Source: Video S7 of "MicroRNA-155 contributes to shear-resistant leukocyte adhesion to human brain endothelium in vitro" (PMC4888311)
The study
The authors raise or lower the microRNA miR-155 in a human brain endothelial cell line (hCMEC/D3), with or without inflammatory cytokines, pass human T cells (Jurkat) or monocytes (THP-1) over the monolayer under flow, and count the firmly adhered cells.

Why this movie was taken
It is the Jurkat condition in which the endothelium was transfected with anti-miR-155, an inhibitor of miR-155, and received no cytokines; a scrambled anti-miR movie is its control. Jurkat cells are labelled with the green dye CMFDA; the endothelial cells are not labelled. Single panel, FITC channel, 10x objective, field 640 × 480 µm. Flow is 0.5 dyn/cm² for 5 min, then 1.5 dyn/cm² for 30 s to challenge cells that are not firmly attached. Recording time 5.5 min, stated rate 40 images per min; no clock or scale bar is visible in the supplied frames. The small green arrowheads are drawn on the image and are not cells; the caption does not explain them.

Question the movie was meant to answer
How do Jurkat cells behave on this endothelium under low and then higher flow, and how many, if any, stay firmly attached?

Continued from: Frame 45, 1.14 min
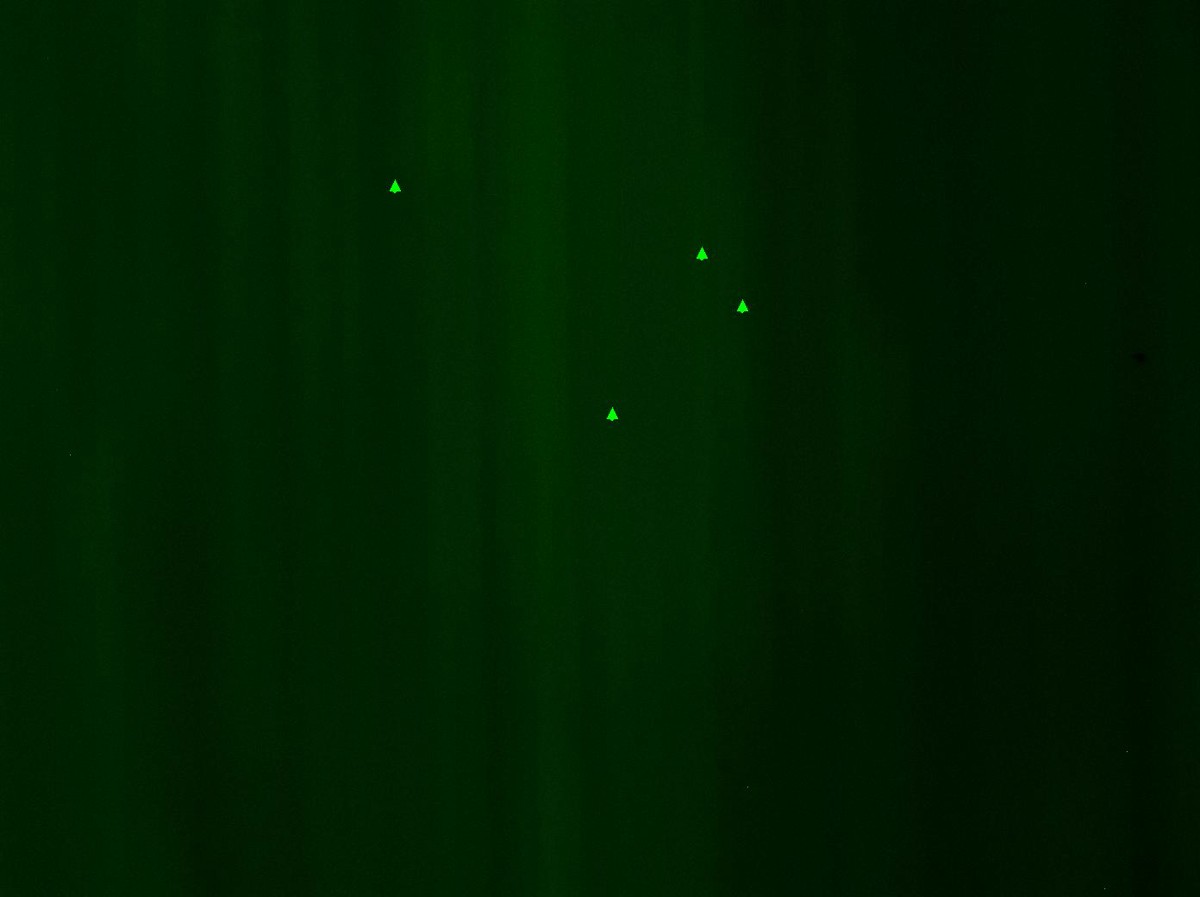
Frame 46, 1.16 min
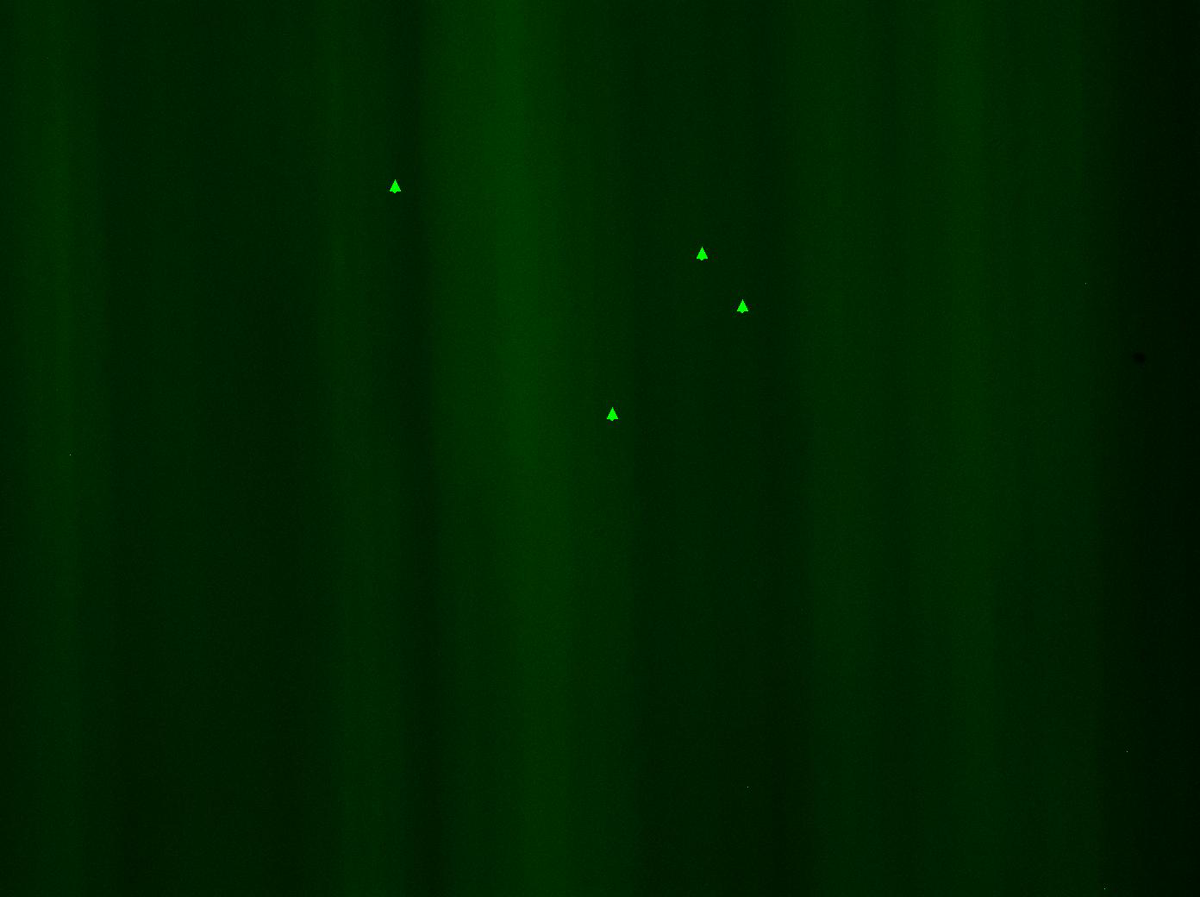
T cells are probably still streaming above the endothelium, now spread across more of its width, and none has visibly arrested. In just over a second, broad CMFDA bands have appeared over most of the flank that had been dim, while the strip beside it has darkened. Cells therefore do travel along that side, and light reaches it. My preference at 1.14 min for a lasting shortage or weak illumination there was too strong; only the outermost margin stays dark.

The strongest band lies close to its previous path but is broader and brighter. Probably another group of cells has followed a similar route, by chance or because delivery favours it. A bound cell would be a compact spot, not a diffuse streak along the whole field, so this repetition is not capture.

No compact cell is left where bands have faded, nor at the arrowheads. With most cells probably still out of reach of endothelial ligands, this remains a weak test of adhesion.

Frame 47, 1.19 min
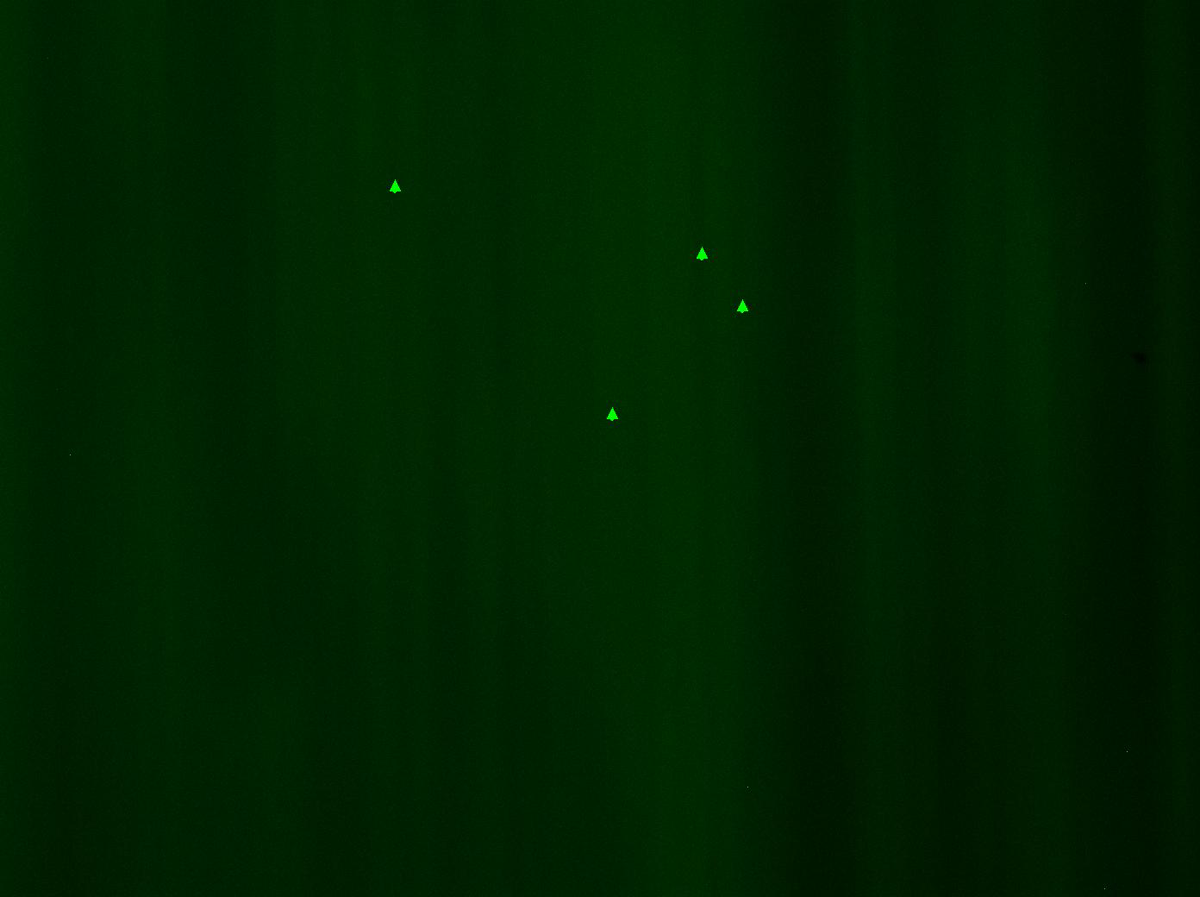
T cells probably keep streaming above the endothelium on new paths, and none has visibly arrested. In just under 2 s the strongest CMFDA band of the last frame has faded, and a weaker, broader glow now lies roughly 70 µm across the flow from it, over a strip that had been dark. A neighbouring strip has dimmed in turn. This loss weakens my suggestion that delivery favours one route; the repeat at 1.16 min was probably chance.

A faint streak now reaches the far edge of the flank, so I was wrong that its outermost margin stays dark; occasional cells probably pass there too.

The lower contrast between bands probably reflects cells spread more evenly across the stream, or fewer bright ones caught, and is within the variation already seen. No compact cell remains along the faded path or at the arrowheads, so capture by this miR-155-inhibited endothelium is still undetected and barely tested.

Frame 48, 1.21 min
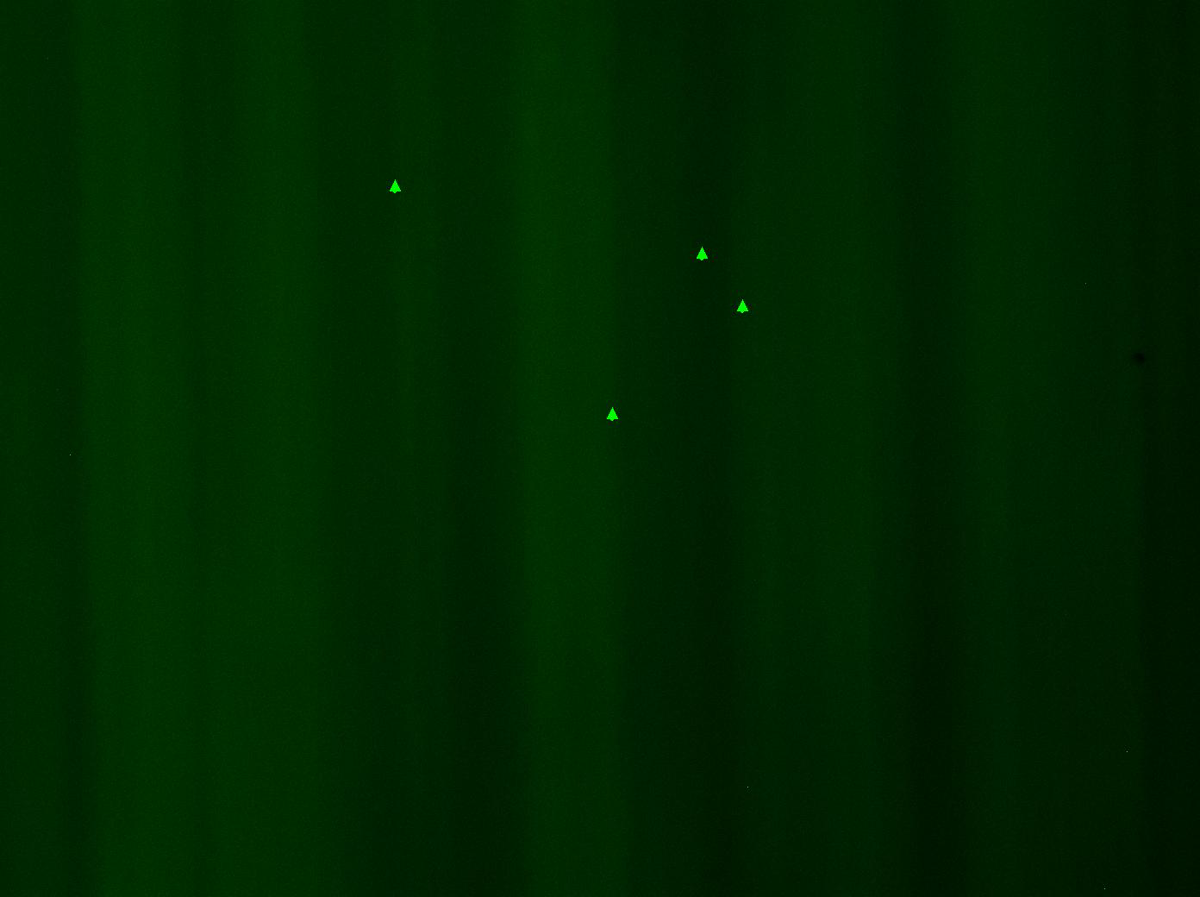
T cells probably keep streaming above the endothelium along newly occupied paths, and none has visibly arrested. In just over a second, the strip carrying the strongest CMFDA glow has darkened, a neighbouring dark strip has partly filled in, and three brighter bands have formed elsewhere. The contrast between bands has returned, so the more even spread I suggested at 1.19 min was at most momentary.

Several bands are now about 50 µm wide, with fairly uniform brightness and distinct edges. A single Jurkat cell, roughly 11 µm across, could leave such a band if it were blurred by travelling far out of focus, perhaps around 100 µm above the monolayer for a typical 10x lens; overlapping cells remain possible. At settling speeds of a few micrometres per second, a cell that high would need tens of seconds to reach endothelial ligands and would leave the field first.

No compact cell appears along the vacated path or at the arrowheads.

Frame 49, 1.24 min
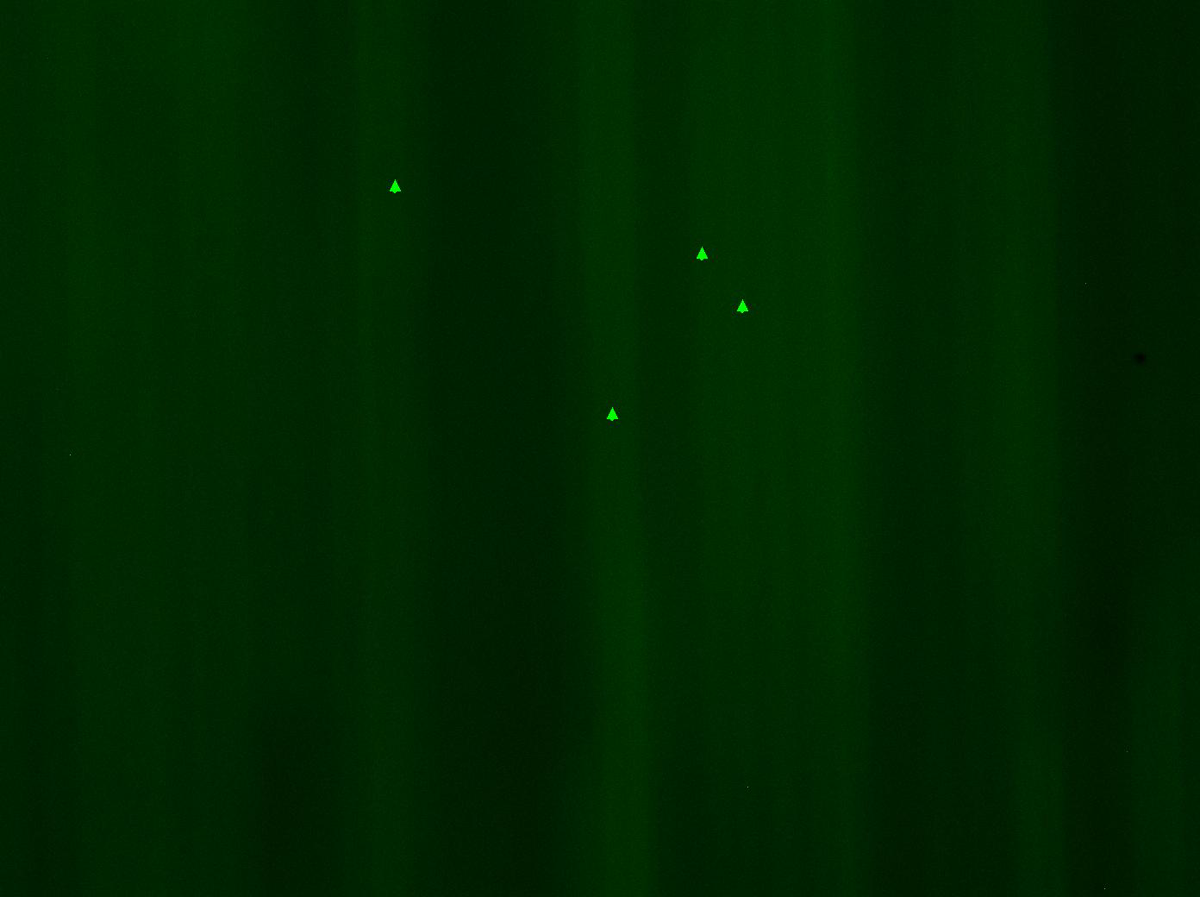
T cells probably keep streaming above the endothelium on new paths, and none has visibly arrested. In just under 2 s, the CMFDA bands on one flank have faded, the strong central path has largely darkened, and glow now fills the formerly dark strip around two arrowheads. That glow is diffuse and runs most of the field's length, so it reflects cells in transit rather than capture at those marks.

The bands now differ in width. The broadest, near 90 µm, probably combines several cells. The clearest narrow one is about 30 µm wide, and if one cell made it, that cell travelled perhaps 40 µm above the monolayer, lower than I estimated for the bands at 1.21 min. Even so, it would need ten seconds or more to settle within reach of endothelial ligands, but should leave the field in a fraction of a second.

No compact cell remains along the vacated paths, so adhesion to this endothelium is still barely tested.

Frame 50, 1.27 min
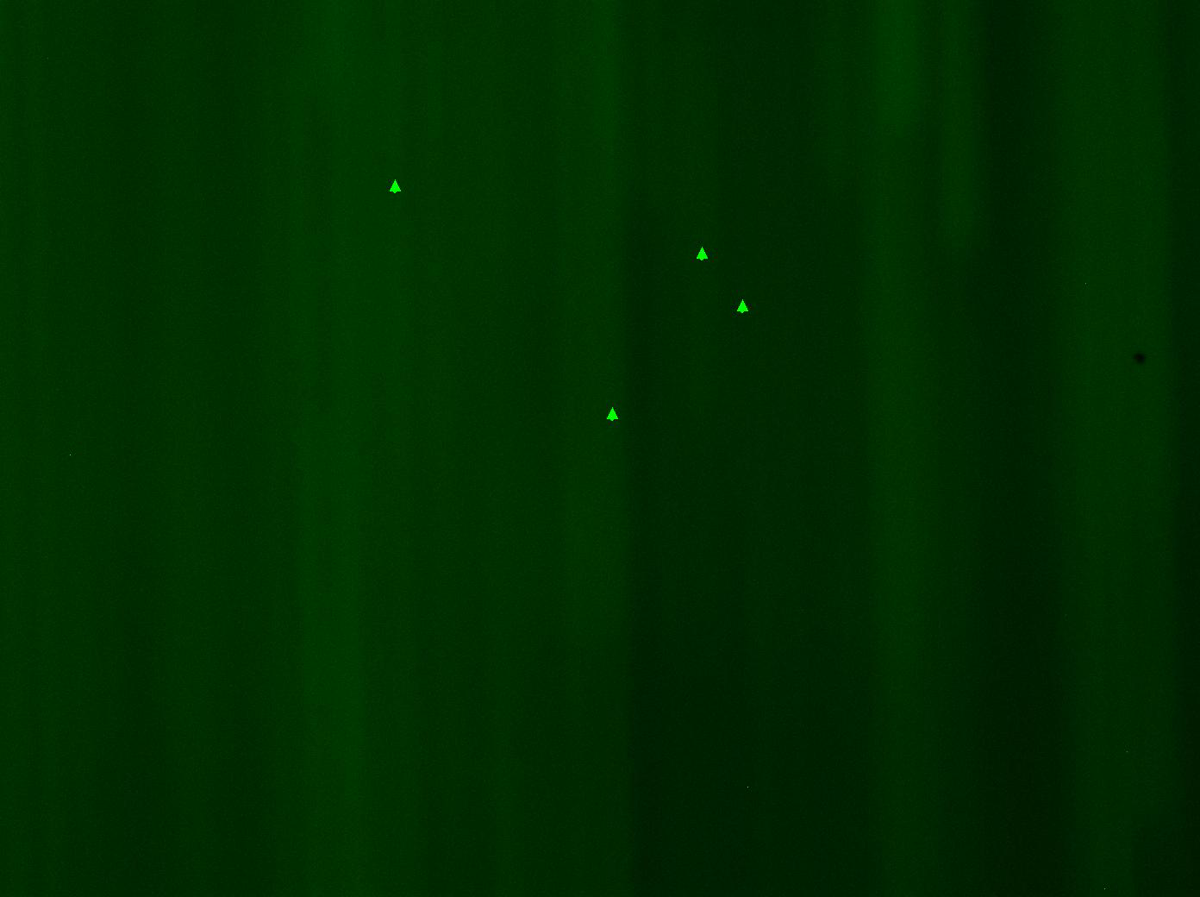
T cells probably keep streaming above the endothelium on new paths, some perhaps lower than before, and none has visibly arrested. In just under 2 s, the CMFDA glow around two arrowheads has faded without leaving a compact cell, which supports reading it as cells in transit. Broad bands now fill the strip beside it and a flank that was dark.

Two streaks on the other side end inside the field with soft, rounded tips. Each tip probably marks where a cell was when the exposure began or ended, so a tip alone is not arrest. The clearer streak is only about 25 µm wide; if one cell made it, that cell travelled perhaps 25 to 30 µm above the monolayer, lower than the cell I estimated at 1.24 min. At typical settling speeds it would still need several seconds to reach endothelial ligands, but should leave the field in well under one.

Adhesion therefore remains barely tested.

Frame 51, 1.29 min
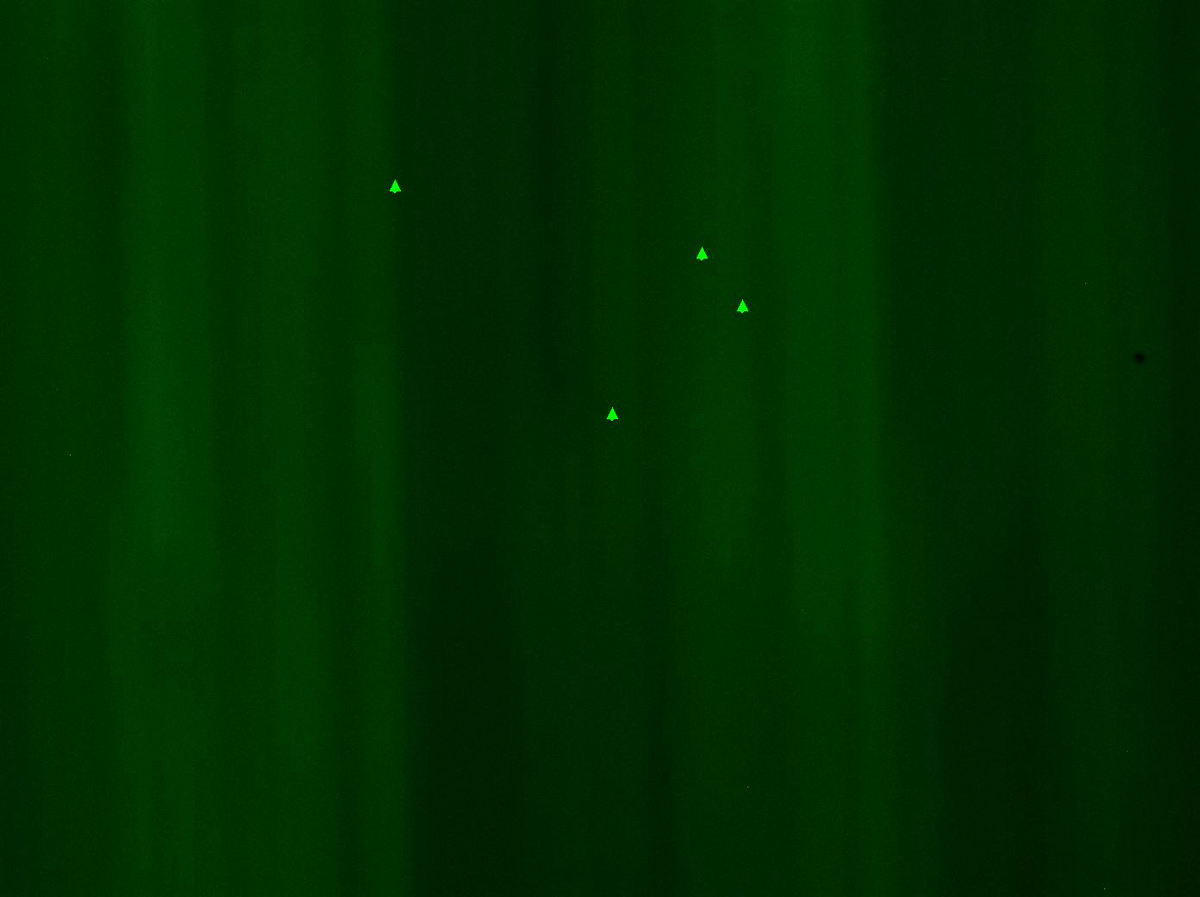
T cells probably keep streaming above the endothelium on new paths, and none has visibly arrested. In just over a second, the two round-tipped CMFDA streaks have vanished without leaving a compact cell where either ended, which supports reading those tips as exposure limits rather than captures. The strip on one side of the central arrowheads has darkened, while glow has returned around two of them and beside them. It is again diffuse and streaked, so it is not adhesion at those marks.

Several bands now fade or begin partway along the field, as would cells caught for only part of their crossing. The clearest are roughly 45 to 50 µm wide, so the narrower streaks at 1.27 min look like chance low passages, not the start of cells settling toward the surface.

Without a sign that more cells are coming within reach of endothelial ligands, the absence of capture still says little about this miR-155-inhibited monolayer.

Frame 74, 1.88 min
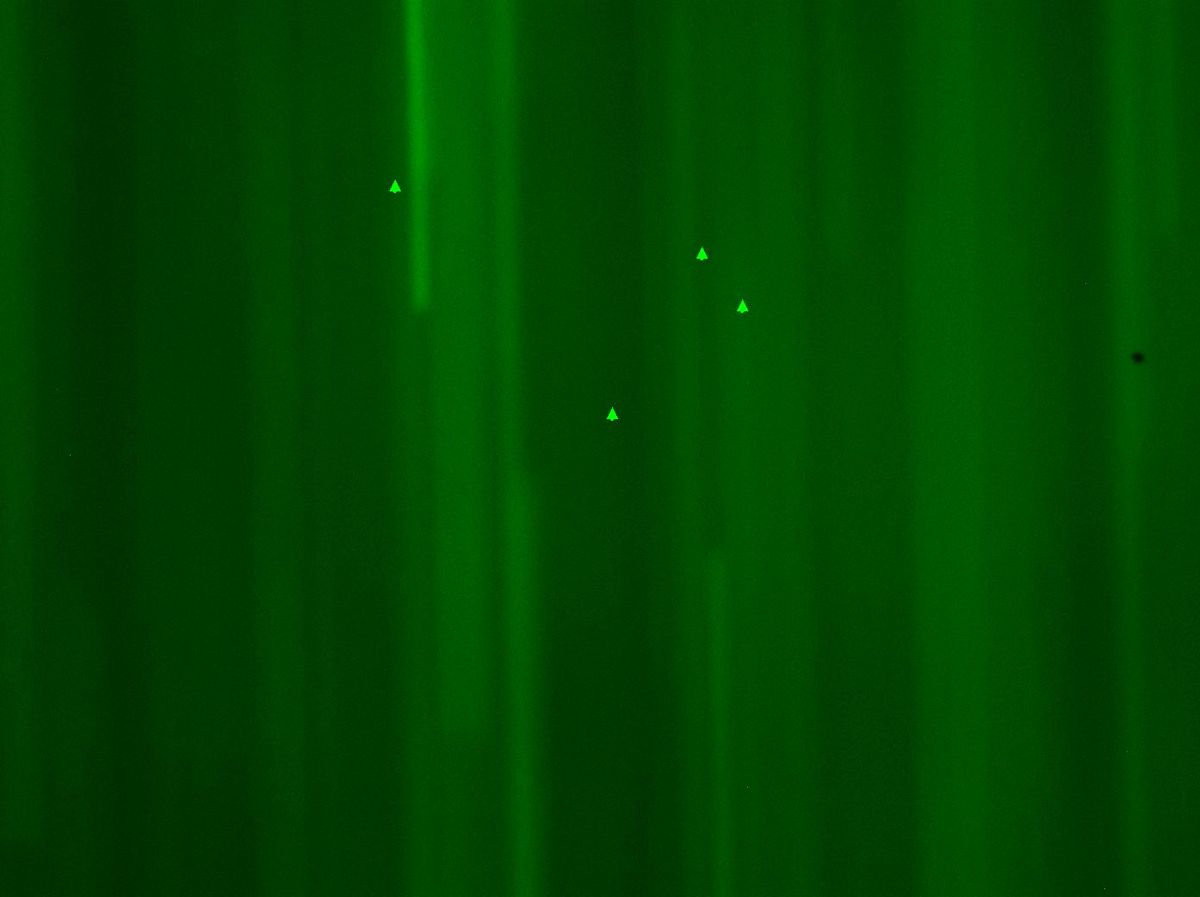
Jurkat cells are now probably reaching the layer just above the endothelium, but none has visibly arrested. Over 35 s the broad CMFDA bands have been joined by narrower and brighter streaks: one about 15 µm wide already at 1.32 min, then, from about 1.50 min onward, a growing trickle with the sharpest about one Jurkat diameter wide, so those cells pass near the focused monolayer. I dismissed the narrow streaks at 1.27 min as chance; their recurrence from the next seconds onward suggests that cells really are coming lower.

Cells had time to settle roughly 100 µm, and flow is slowest at the wall, so near-wall cells also arrive later than midstream ones. The rising glow fits more cells overall.

The sharpest streak, beside one arrowhead, covers at least 160 µm in an exposure of at most 1.5 s. Such a cell moves over 100 µm/s, too fast to be held by sustained bonds. No compact cell remains, but this miR-155-inhibited endothelium may now start to be tested.

